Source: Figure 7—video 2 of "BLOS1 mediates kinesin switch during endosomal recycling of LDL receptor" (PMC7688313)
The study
The authors use liver-specific mouse mutants and cultured liver cells to ask how recycling endosomes carrying the LDL receptor are transported along microtubules, and which motor proteins and partners are involved.

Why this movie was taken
To watch recycling endosomes and their microtubule tracks together in a living cell. The methods indicate Hep G2 cells; the caption names neither cell line nor treatment, and no knockdown is mentioned. Green is RAB11A-GFP (recycling endosomes); red is Tubulin Tracker Deep Red (microtubules). Zeiss LSM 880 Airyscan, 0.32 s between frames. One panel: labels place the perinuclear side at upper right and the peripheral side at lower left. Small white arrows mark selected microtubule intersections; magenta circles mark selected endosomes. The first frame shows both colours, the last only red with a circle and a short line; the frame count suggests the sequence plays twice, but this is inferred. Clock 00:00 to 00:54 (min:s). Scale bar 5 µm.

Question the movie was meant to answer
How do recycling endosomes move along microtubules, and how do they behave where microtubules cross?

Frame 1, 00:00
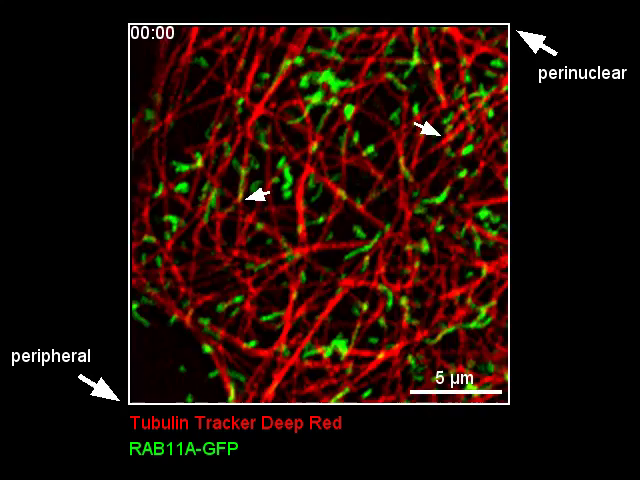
The recycling endosomes of this cell, probably a Hep G2 hepatocyte-like cell, are spread through a dense microtubule mesh, the network they use to carry receptors back to the surface. From other work, LDL receptors release LDL in acidic early endosomes and return to the plasma membrane, partly through RAB11A-positive carriers. Kinesins generally pull such carriers toward microtubule plus ends, usually peripheral, and dynein pulls them inward. Where tracks cross, motors on one endosome can engage two microtubules, so the endosome may pass, pause, switch or reverse; the movie probes these choices.

At this moment Tubulin Tracker shows thick bundles and finer filaments crossing at many angles, so an endosome would meet an intersection every micrometre or so. RAB11A-GFP marks small vesicles, tubules up to about 2 µm long and a few larger clusters, with no single dominant perinuclear pool in this field. Many tubules lie along microtubules, which suggests attachment and perhaps stretching by motors. Others sit in apparent gaps, either untethered or on filaments too faint or out of focus to see. A few reach the microtubule-poor peripheral corner, probably near the cell edge. One frame cannot show which endosomes are moving, or in which direction.

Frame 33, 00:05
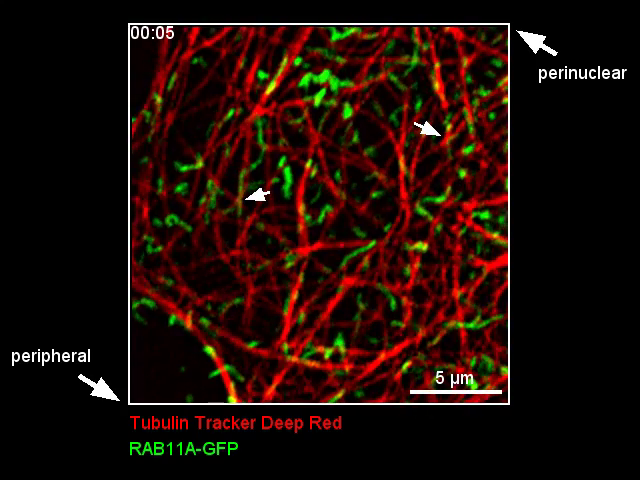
Over these five seconds most recycling endosomes stay near where they were, so the pool is largely held in place and long runs are few. The roughly 2 µm tubule beside the central microtubule crossing keeps its place and shape, as does the thick short tubule in an apparent gap. Free carriers this small would probably drift or tumble, so many are likely tethered, perhaps by opposing motors, contacts with several microtubules, or actin.

A minority change. At the arrowed crossing farther from the perinuclear side, a Y-shaped tubule gains a connection: by about 00:03 one of its arms meets a neighbouring tubule, and by 00:05 they look like one continuous RAB11A-positive membrane about 5 µm long, reaching back toward a microtubule junction. The arm probably grew along a filament and then fused or made close contact, though a bridge drifting into focus is possible. Another tubule, on the peripheral side of the centre, is gone, having moved off or left focus. The lower cluster becomes smaller and more divided, probably through membrane remodelling, departing carriers or focus.

Fine microtubules fade while thick bundles persist. Filament bending, depolymerisation or focus drift could each explain this.

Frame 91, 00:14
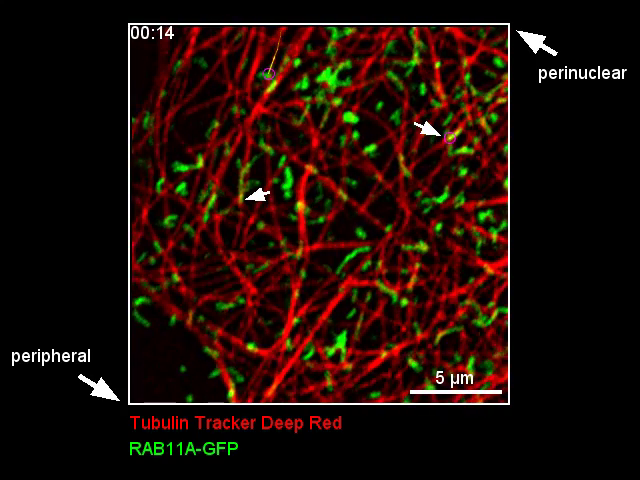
Against a mostly stationary pool, two recycling endosomes now make directed runs toward the periphery. The first, a short tubule just under 1 µm long, enters from the perinuclear side at about 00:05 and travels roughly 3.5 µm, at about 0.8 µm/s before it slows. By 00:11 its leading tip has reached the arrowed crossing nearer the nucleus, where it stays through 00:14. The second appears at about 00:11, waits nearly a second at the edge of the field, then covers about 2.3 µm at nearly 1 µm/s. By 00:14 it comes up to another RAB11A tubule parked on a thick microtubule bundle.

These straight runs at motor-like speeds suggest microtubule transport, probably kinesin-driven given the outward direction, though microtubule polarity is not shown. The stop at a crossing fits motors engaging a second filament or meeting an obstacle; detachment or motor inactivation are alternatives.

The branched tubule at the other arrowed crossing keeps its place and stays joined to its neighbour, and the central tubule also largely holds its position, consistent with tethering.

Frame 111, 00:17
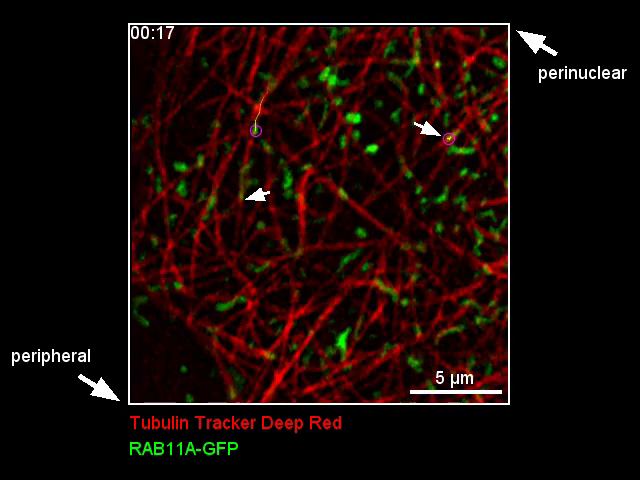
The second recycling endosome meets a RAB11A tubule already parked on the thick bundle and is not stopped by it. Between about 00:14 and 00:15 it runs onto that tubule, speeds up to about 1.5 µm/s and then leads an elongated RAB11A signal out of the tubule's far end. By 00:17 a compact carrier is clear of it, about 3 µm nearer the periphery. It may have slid past on a neighbouring filament, or touched or fused and been pulled out again; because the signals overlap, I cannot be sure the carrier that leaves is the one that arrived. It slows briefly near 00:16 where several microtubules converge, then continues on a slightly altered heading. Kinesin remains the likely motor, though none is visible.

By contrast, the first endosome remains at the arrowed crossing nearer the nucleus, now for about six seconds, so crossings do not impose one outcome; local filament geometry or the number of engaged motors probably matters. The tubule at the other arrowed crossing holds its position, but its bridge to the neighbour is lost at about 00:16. RAB11A-GFP and tubulin dim together at 00:17, so I would not read that as endosome loss or microtubule depolymerisation.

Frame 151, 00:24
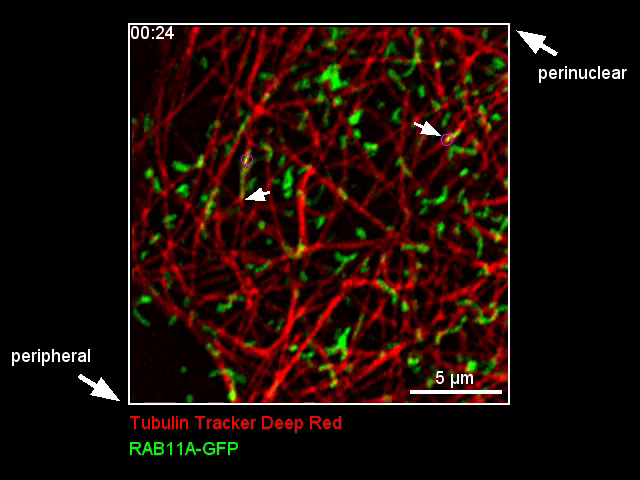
The second recycling endosome runs up to the forked tubule parked along its path and stops there. It covers about 2.3 µm more toward the periphery, reaches the fork at the tubule's rear by about 00:21, then slips back about half a micrometre by 00:24. The tubule's front lies at the arrowed crossing some 2 µm ahead, so a carrier held at the crossing, rather than the crossing itself, may be the obstacle. Yet this endosome got past another parked tubule at 00:15, so parked membrane need not block; the fork, a tether or opposing dynein could matter, and fusion cannot be excluded.

The tubule left on the thick bundle now moves too. From about 00:19 it stretches as a thin rod nearly 3 µm long through the microtubule junction, beside the endosome's path, and by 00:22 its signal is split either side of the junction, as expected if motors pull one end while the other is held.

The first endosome is still at the crossing nearer the nucleus, about 13 seconds after arriving, so this is a long pause rather than a brief track switch. Near the centre, one straight tubule becomes forked in place, perhaps pulled along diverging microtubules. Both labels regain brightness, supporting an imaging cause for the dimming at 00:17.

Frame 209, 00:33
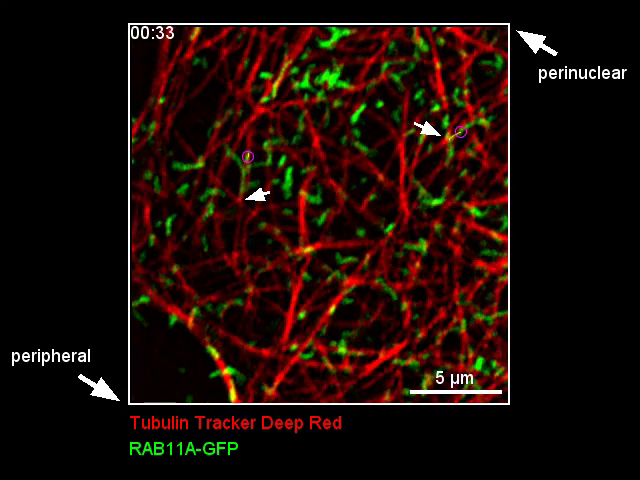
The first recycling endosome reverses at the crossing nearer the nucleus. It holds there until about 00:32, some 20 seconds after arriving, then backs about 0.8 µm toward the perinuclear side within roughly a second. Its RAB11A signal falls at the crossing and rises more than a micrometre inward, where its inner end now touches a RAB11A-positive cluster, so the carrier itself has moved. The signal left at the crossing probably belongs mostly to a separate tubule that lay across it before the endosome arrived. A long hold followed by a quick backward step fits a tug-of-war in which dynein gains over kinesin, though a switch to a crossing filament of opposite polarity would look similar.

The second endosome stays behind the forked tubule at the other arrowed crossing, with about 0.3 µm of further backward creep, so this hold is also prolonged.

The peripheral cluster holds until about 00:31, then shrinks abruptly as microtubules change across the field, so a focus shift is likelier than mass departure of carriers. It also makes the exact distance of the reversal less certain.

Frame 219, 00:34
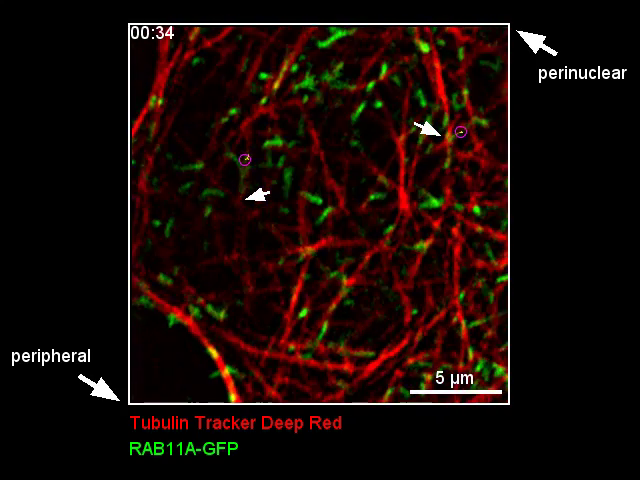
Both marked recycling endosomes are essentially held over this second or so, with neither resuming a run. The first stays where its backward step left it, about 0.8 µm to the perinuclear side of its crossing. It therefore made a short step and stopped again, at least for now, rather than running steadily inward. Motors that re-engage in opposition, a new tether, or the RAB11A cluster just ahead of it could explain this.

The second shifts only about 0.35 µm toward the periphery, undoing its earlier backward creep. It probably jitters on a flexible tether or between opposing motors behind the tubule, whose fork persists as it fades.

Fine microtubules and RAB11A-GFP fade together across much of the field, fitting a focus change better than depolymerisation or endosome loss. The first endosome's own signal nearly disappears in the same fade, so its position now rests mainly on its marker.

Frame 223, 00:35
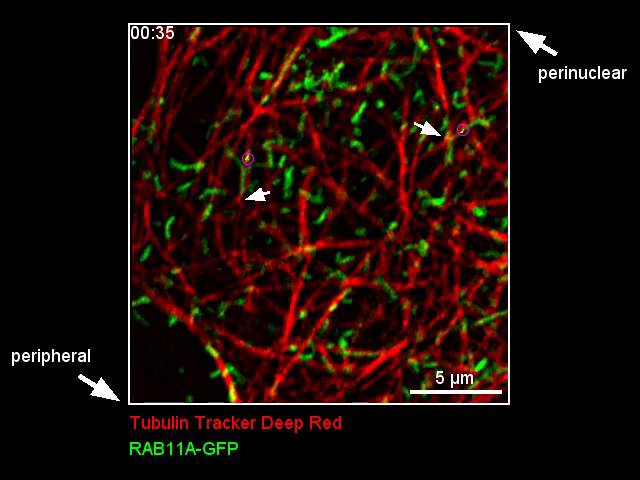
Both marked recycling endosomes remain held. Each shifts less than 0.2 µm, which is within positional jitter, so neither the first, now behind its crossing, nor the second, queued at the other, has resumed transport.

The microtubule mesh does not rebuild here, although fine filaments and many RAB11A-positive tubules reappear together in one step. From other work, microtubules usually grow by only a few tenths of a micrometre per second, far too slowly to fill the field this fast. A focus shift is therefore the likely cause, supporting that reading of the earlier fading.

With the filaments visible again, the tubule at the crossing farther from the nucleus appears aligned with a thin microtubule leading to the intersection. This fits a carrier still attached to its track but stalled there, probably by opposing motors or a second filament. Its rear remains forked, with the second endosome lying between the two arms. The two could therefore be tethered or joined rather than merely queued, though overlap would look the same.

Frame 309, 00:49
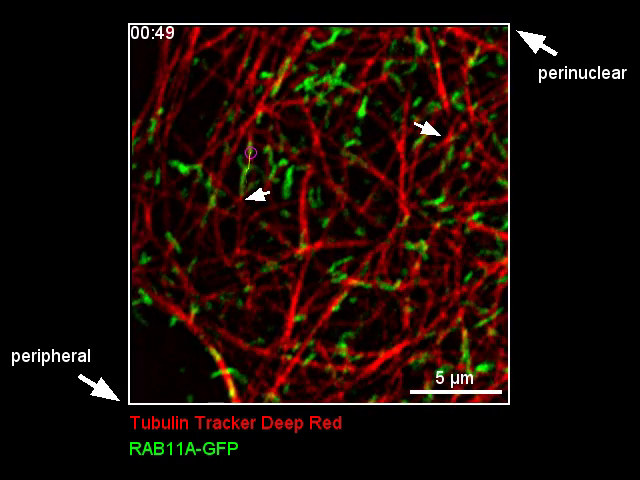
Both marked recycling endosomes now travel back toward the nucleus, so reversal is the outcome at both crossings. The first resumes moving right after 00:35 and runs inward along a filament leading from its crossing, covering about 2.5 µm by 00:40 at roughly 0.5 µm/s before leaving the field. This distance supports real retrograde transport, probably by dynein, so its earlier backward step began an interrupted run.

The second advances about 2 µm from about 00:38, in bursts along the stem of the parked tubule, and reaches the arrowed crossing by 00:42. It holds there until about 00:46, then turns back, at first faster than 1 µm/s, and is 2.4 µm inward by 00:49. The tubule therefore delayed it without being a permanent block, though sliding past and running along joined membrane would look alike. Retracing its path favours a change in motor balance on one track over switching filaments.

From about 00:48 another RAB11A carrier heads outward through the microtubule junction toward the returning endosome at about half a micrometre per second, so this route carries two-way traffic. Elsewhere, one tubule on the peripheral side of the central crossings bends along a curved microtubule from about 00:39 and lengthens to nearly 3 µm by 00:42. The central tubules stay put, so the reversals are local.

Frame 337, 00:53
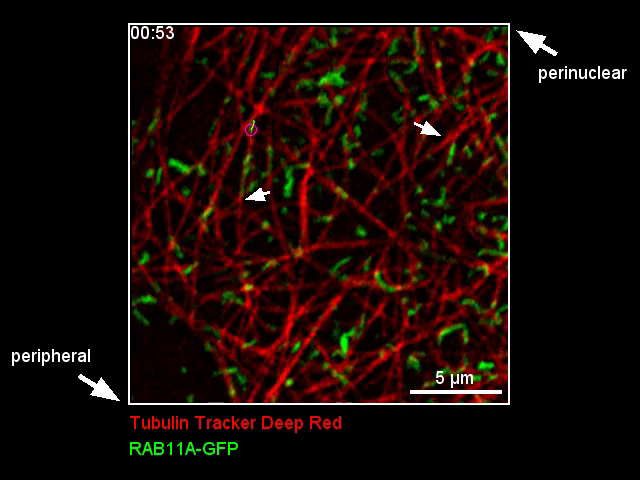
The second recycling endosome meets the oncoming carrier almost head-on. It waits from about 00:49 to 00:50 while the outward-moving carrier closes in along nearly the same route. By about 00:51 their RAB11A signals merge, and an elongated carrier then runs inward roughly 1.6 µm by 00:52 at nearly 1 µm/s. Fusion that pooled their motors would explain the restart. However, RAB11A signal also lies along the route behind it, so the two may instead have passed on neighbouring filaments. The inward run is probably dynein-driven and stalls just short of the junction where several microtubules converge, which it crossed more easily on its way out. Its final slip of about 0.5 µm toward the periphery is less certain, because most of it coincides with an abrupt focus change. The tubule it had queued behind remains near its crossing, weakening the idea that the two were firmly joined.

Elsewhere, the tubule that had bent along the curved microtubule curls further into a hook by 00:52, before the focus change, so this is probably real deformation. An arch-shaped tubule also becomes clear, but it had the same shape at about 00:40 and faded since, so its return is probably focus rather than new bending.

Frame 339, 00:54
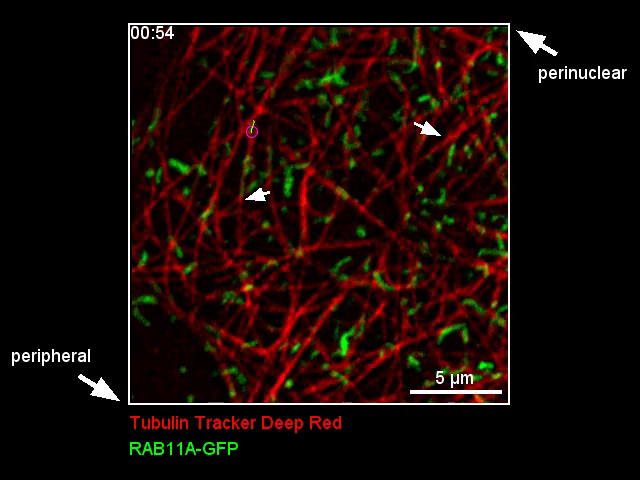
The second recycling endosome stays stalled just short of the junction where several microtubules converge with the thick bundle. Its marked position shifts by less than about 0.2 µm, within positional jitter, so its inward run has not resumed and its backward slip has not grown into an outward one. This fits a carrier still tethered, probably by opposing motors or contact with a second filament. However, its RAB11A signal is faint here, so its position rests largely on the marker.

The rest of the pool is also held. The tubules near both arrowed crossings, the central tubule and the main microtubule bundles keep their places. The hook and arch persist, which supports real membrane curvature held in place, probably by attachment to curved or crossing filaments. A short tubule between the central crossings and the hook looks more sharply bent, but this single-step change could be slight focus drift or a neighbouring vesicle overlapping it.

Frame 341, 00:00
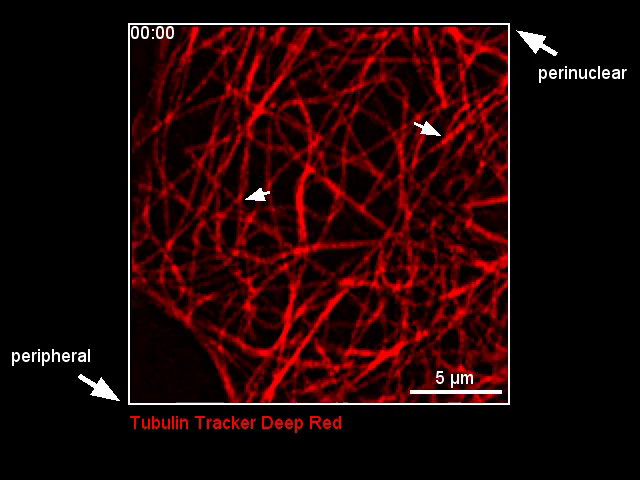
The recycling endosomes have not left the cell: the clock is back at 00:00 and the RAB11A-GFP channel is omitted, so this view shows only the microtubule tracks from the start of the recording. The thick central bundles and the main junctions match those at 00:54, so the major tracks last through the minute while many fine filaments differ, through real turnover, bending or focus change.

A U-shaped microtubule already lies where the RAB11A-positive tubule later forms its hook, and the hook follows one side and the base of that curve. This strengthens the idea that the tubule bends along a pre-existing curved track. A fine filament also runs toward the crossing farther from the nucleus, beneath the later position of the parked tubule, as expected if it was stalled on a track. The pauses and reversals therefore occurred on an established mesh of intersections, but filament polarity and motors remain unseen, so tug-of-war and track switching cannot be separated.

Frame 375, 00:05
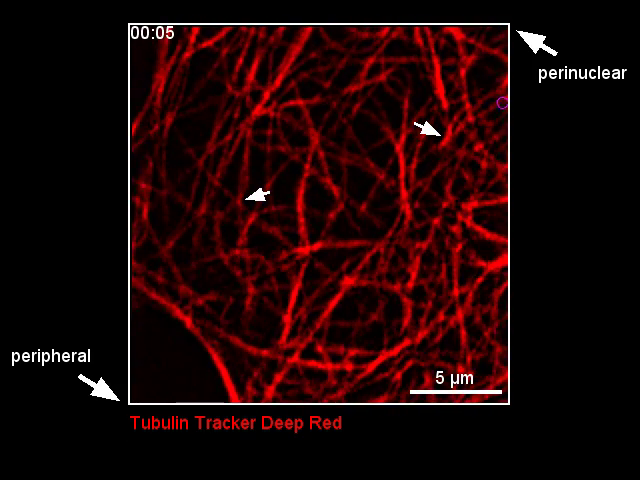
The microtubule tracks look different even before the marked cargo starts its run, though probably more through focus than rebuilding. Over five seconds the main bundles keep their junctions, but many fine filaments on the peripheral side fade step by step, as does the long diagonal filament running from the central bundle toward the lower junctions. That filament dims in patches along its length instead of shortening from one end, which fits slow focus drift or tilting out of plane better than depolymerisation.

Other filaments brighten at the same time. Below the central junction a microtubule gradually appears as a rounded arch, and the bundle on the perinuclear side of the centre becomes stronger. Because these gains and losses run together across the field, a focal plane moving between filament layers explains them most simply; bending or sliding of filaments could add to them.

By 00:05 the first endosome's marker is at the perinuclear edge, among filaments that head toward the nearer arrowed crossing. Its run thus begins where tracks already exist.

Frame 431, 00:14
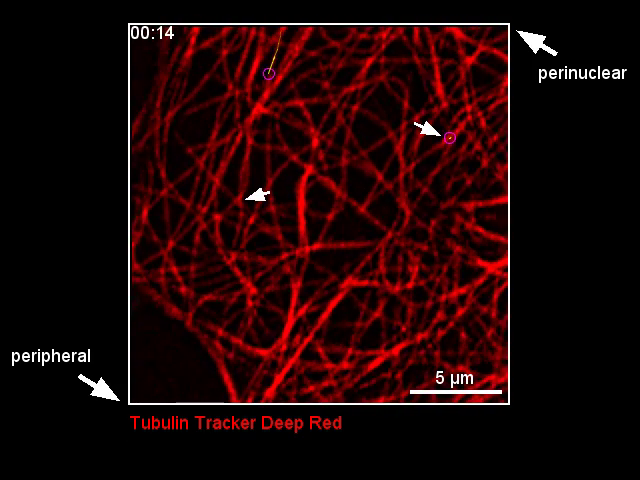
The first recycling endosome travels outward along a nearly straight path to the arrowed crossing nearer the nucleus. Its marker falls from about 0.8 to 0.4 µm/s as it approaches, stops there by about 00:11 and remains through 00:14, after a run of about 3.5 µm. Braking before a hold suggests that load builds gradually, probably through opposing motors or contact with crossing filaments, rather than the track simply ending, since fine filaments run along the path and beyond the crossing. The second endosome appears at about 00:11, lingers nearly a second at the field edge, then runs at about 0.9 µm/s alongside filaments converging on the thick bundle.

Fine peripheral microtubules return together from about 00:08 while the bundle near the cell edge weakens. The long diagonal filament reappears along its length, and the perinuclear-side bundle and the arch fade again. This joint return to the earlier appearance within seconds supports focus drift over depolymerisation, and over filaments having moved or slid together.

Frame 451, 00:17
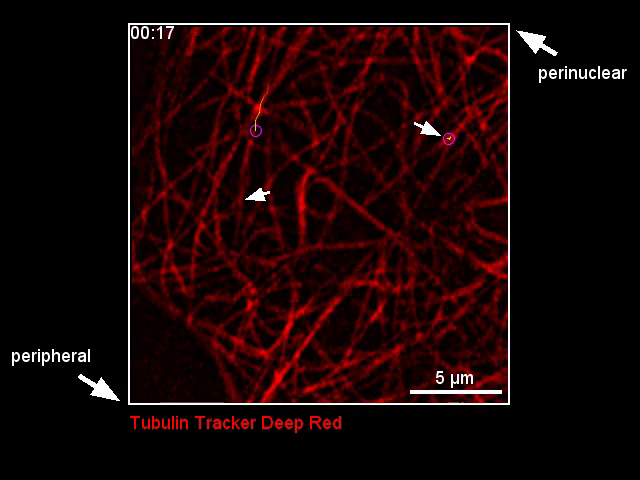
The second recycling endosome passes through the microtubule junction with only a brief slowdown, then leaves along filaments that lead toward the arrowed crossing farther from the nucleus. Its marker covers just over 3 µm toward the periphery, again averaging about 1 µm/s. It slows at the junction near 00:16, moves on quickly, then slows again on a heading turned slightly away from its approach. With RAB11A-GFP omitted, the tubulin signal shows filaments diverging beyond the junction, so the endosome probably had a choice of tracks here. Staying on one bent filament or stepping to a neighbour would both give this path. The outward direction still suggests kinesin.

The first endosome jitters by less than about 0.2 µm at its crossing, so it remains held and the two sites have different outcomes at the same time.

Fine and thick microtubules dim together, most sharply in the last step, while the main central tracks keep their layout; this fits an imaging change better than depolymerisation.

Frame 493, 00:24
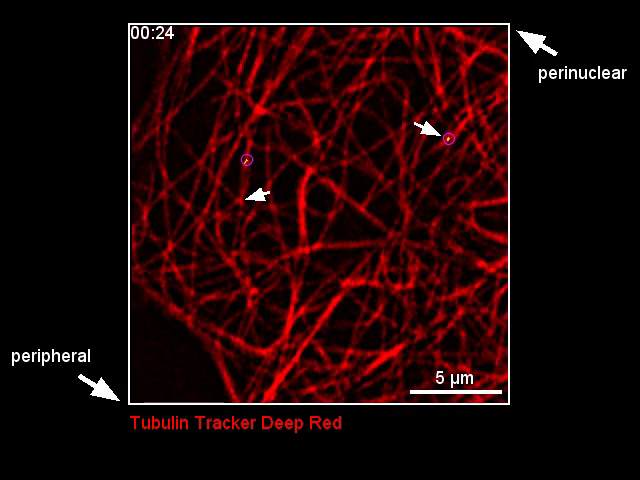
The second recycling endosome stops and slips back although its microtubule track appears to continue, so running out of track is an unlikely cause. It speeds up from roughly 0.5 to nearly 1 µm/s between 00:17 and 00:19, then slows and halts by about 00:21, after some 2.3 µm of outward travel. In the tubulin signal, a thin filament runs through this site toward the arrowed crossing, which still lies about 1.5 µm ahead. This leaves the forked RAB11A-positive tubule, not shown here, as a possible obstacle, although the same endosome had passed another parked tubule moments earlier. The backward slip of about half a micrometre roughly follows its incoming path, as expected if dynein pulls against kinesin or some motors let go. A fine crossing filament too faint to see could also contribute.

The first endosome moves less than 0.2 µm and remains held at its crossing.

The microtubule mesh brightens again overall, with the main bundles still in place, so its dimming at 00:17 was not lasting depolymerisation.

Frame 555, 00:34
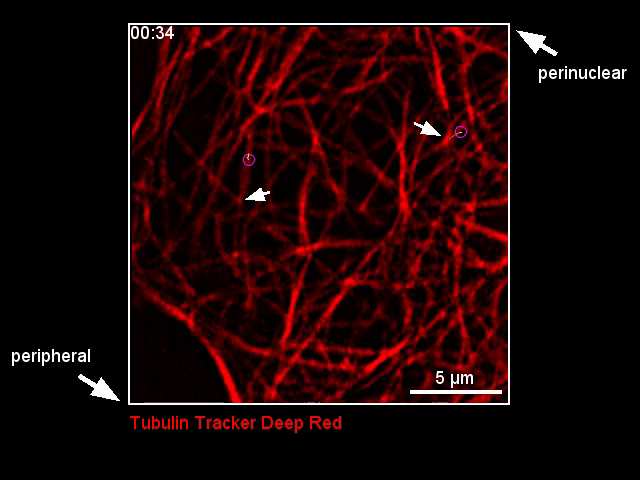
The first recycling endosome leaves its crossing inward, while the second stays stalled. After its long hold, the first starts back at about 00:32, moves some 0.75 µm toward the nucleus within a second, then barely shifts through 00:34. This halting start fits dynein gaining against motors that still hold, although stepping onto a crossing filament is also possible. The second slips back about 0.25 µm around 00:30 and returns by 00:34, as expected for a flexible tether or opposing motors.

The tracks probably did not rebuild to release the first endosome. From about 00:31, the perinuclear-side bundle strengthens, the arch re-emerges, the long diagonal filament fades and the bundle near the cell edge sharpens, the same set of changes that came around 00:05 and then reversed. Such recurrence fits a returning focal plane better than repeated assembly and depolymerisation.

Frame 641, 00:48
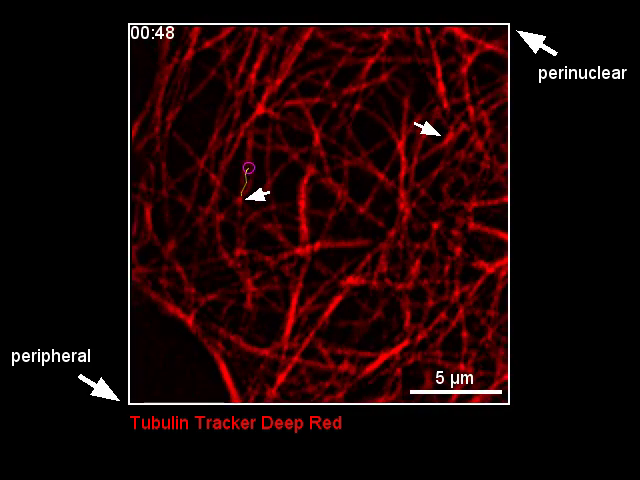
Both recycling endosomes end up travelling inward, but they get there differently. The first speeds up after its halting start, running along a filament that leads from its crossing toward the nucleus at about 0.3, then 0.6 µm/s, and leaves the field by about 00:40. Its release is probably dynein-driven and, once under way, meets little resistance.

The second first advances roughly 2 µm outward from about 00:38, averaging about 0.5 µm/s in bursts, slower than its earlier runs, consistent with motors working against drag along the parked tubule, which is not shown here. It slows into the arrowed crossing, holds until about 00:46, then returns some 1.5 µm by 00:48, starting at over 1 µm/s. Its return path lies within about a quarter micrometre of its outward one, close enough for reversal on one track, though a neighbouring filament remains possible.

Around 00:36 radiating filaments and a loop appear together below the central bundle, then fade as that bundle strengthens, as expected when focus moves between layers. Some apparent crossings may therefore be filaments stacked at different depths, which could help explain why endosomes pass some and stop at others.

